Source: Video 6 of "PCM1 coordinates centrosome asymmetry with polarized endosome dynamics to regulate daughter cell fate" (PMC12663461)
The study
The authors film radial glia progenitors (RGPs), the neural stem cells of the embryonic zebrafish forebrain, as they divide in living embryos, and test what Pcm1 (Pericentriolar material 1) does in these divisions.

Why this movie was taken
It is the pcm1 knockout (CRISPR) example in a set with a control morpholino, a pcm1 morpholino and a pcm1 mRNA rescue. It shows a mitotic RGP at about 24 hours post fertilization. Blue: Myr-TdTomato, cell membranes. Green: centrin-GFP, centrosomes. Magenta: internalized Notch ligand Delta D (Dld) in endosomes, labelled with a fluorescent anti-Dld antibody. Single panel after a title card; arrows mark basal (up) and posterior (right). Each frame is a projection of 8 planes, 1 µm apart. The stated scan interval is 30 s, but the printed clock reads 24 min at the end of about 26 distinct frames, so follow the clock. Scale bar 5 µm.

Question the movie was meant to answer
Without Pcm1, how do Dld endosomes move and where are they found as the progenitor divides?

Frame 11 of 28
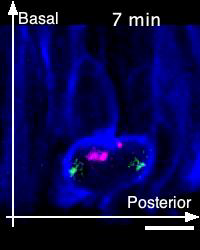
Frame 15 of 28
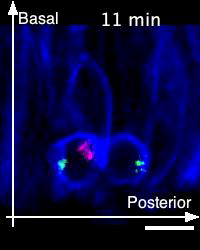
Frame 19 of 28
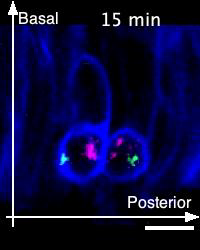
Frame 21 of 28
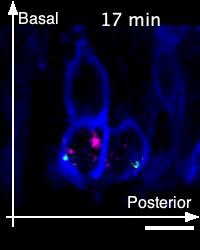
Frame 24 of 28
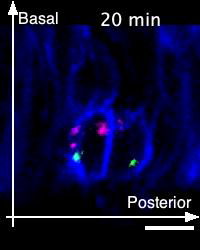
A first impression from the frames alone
Most internalized Delta D goes to the anterior daughter and stays there, opposite to the usual posterior bias. Frames: the cluster is slightly anterior of the midpoint between the centrosomes at 7 min, lies on the anterior side of the furrow at 11 min, and still holds most of the visible signal at 24 min. Known: in this tissue most Delta D normally enters the posterior daughter. Inference: inheritance remains unequal without Pcm1 but the side is wrong. This looks more like lost directional cueing than lost asymmetry. The cluster already lay anterior at 0 min, so passive inheritance of its starting position is a serious alternative.

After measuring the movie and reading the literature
Notch-ligand cargo goes anterior without Pcm1
In this one dividing fish neural stem cell lacking Pcm1, nearly all the visible Notch-ligand cargo ends up in the front daughter instead of the rear one, an outcome the paper already counts as the most common one in its knockouts.

What cannot be tested comes first: there is one knockout movie, so neither repetition nor the link between starting position and outcome can be checked in knockouts, and the mechanism is untested.

The observation holds in this 1 cell. Once the furrow forms, Delta D signal is anterior in 16 of 16 frames at four thresholds. It is near complete at 9-12 min (-0.94 to -1.00) and still -0.65 to -0.91 at 20-24 min. Against a clean split, it falls to about -0.2 at 16 min, when posterior spots appear, and total signal jumps several-fold between neighbouring frames. The side is firmer than the amount.

Measured likewise, the control ends posterior (+0.33 at frame 22, then +0.51 to +1.00 in later valid frames) and so does the rescue (+0.21 to +0.99 from frame 31). The morphant runs between -0.32 and +0.22 after separation.

Passive inheritance is weakened, not excluded. The cluster began anterior (about -8 px from the midpoint), reached the centre at 5 min (-1 px), then moved about 1.2 µm anterior by 10 min. A single clump cannot show whether it was driven.

The paper already reports this. Fig. 2a prints the cell. Fig. 2b, by my reconstruction, has 14 of 25 knockout divisions anterior against about 6 of 37 controls. Fig. 2d and the text report an anterior shift and a lack of directionality. The lost-direction half of the reader's inference is therefore the authors' own conclusion.

The other half, that asymmetry is kept, is not supported. Unequal divisions are equally common in knockouts (19/25) and controls (29/37), but knockout cells hold only about 7-8 Dld dots (Supplementary Fig. 3d). Coin-toss partition of 8 dots of variable brightness passes the paper's 0.2 threshold in 67-76% of divisions, which already accounts for 19/25. The simulation assumes independent dots and lognormal brightness.

Nor is reversal established: 14 of 19 unequal knockout divisions are anterior (p=0.064), the morphant gives 13 of 25, and together 27 of 44 (p=0.17). The even split drawn in Fig. 3f does not match the knockout bars, and the printed chi-square is not recovered from reconstructed counts, although the shift remains significant.

The nearest outside paper opened, PMC11006876, ties unequal endosome inheritance to microtubule asymmetry in spinal cord precursors, without Pcm1.

Verdict: real in this cell, typical of the paper's own knockout data, and no new finding. The useful next test is per-cell knockout data with full-depth stacks, scored for side and degree against a chance partition.

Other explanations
1. Random partition of few particles (part of the best explanation). For: the simulation above; morphant 13 of 25 unequal divisions anterior. Against: for 8 independent dots an index beyond 0.9 is rare (1-5%), although here the signal is mostly one clump, which can only go one way; knockout 14/19 anterior leans away from even (p=0.064).
2. Passive inheritance of starting position. For: the cluster lay anterior at 0-3 min and ended anterior. Against: it was at the centre at 5 min and moved anterior afterwards; the control cell's early index swung from -0.84 to +0.80 between sampled frames before ending posterior. About 25% for this cell; the deciding test needs many cells.
3. True anterior reversal. For: 14/19 anterior (95% interval 51-88%), Fig. 2d mean anterior. Against: exact p=0.064; morphant 13/25; pooled 27/44, p=0.17. About 20%.
4. Focus or projection artefact. For: swings in total. Against: side stable in 16/16 frames. Under 10% for the side; more likely to affect the degree.
5. Normal minority outcome: about 6 of 37 controls are anterior. Cannot be excluded for one cell.

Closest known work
PMC12663461 (source, opened): same cell, same result, counted across cells; it does not, in the passages read, separate side from degree or compare with a chance partition.
PMC11006876 (opened, passages): zebrafish spinal cord; unequal Sara-endosome inheritance explained by spindle-microtubule asymmetry. Nearest outside paper; different tissue and marker, no Pcm1.
PMC5467175 (abstract only): fly Sara-endosome dispatch from the central spindle.
PMC7679139 (abstract only): zebrafish retina, Notch and endocytic pathway in asymmetric divisions.
The source's reference 12 (Par-3/dynein-dependent posterior Dld movement) was not found in the searches and not read.
Left as new: nothing observational.

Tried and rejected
A check took part of the white 'Posterior' label as a centrosome; its axis positions were discarded and redone. Control frames 19 and 28 in a check had failed centrosome detection and are excluded. Early morphant frames have centrosomes close together in projection and were not used. Equal unequal-division frequency (19/25 vs 29/37) was first read as retained asymmetry; rejected after the chance simulation. Supplementary Video 3 was not measured because it has no centrosome marker.

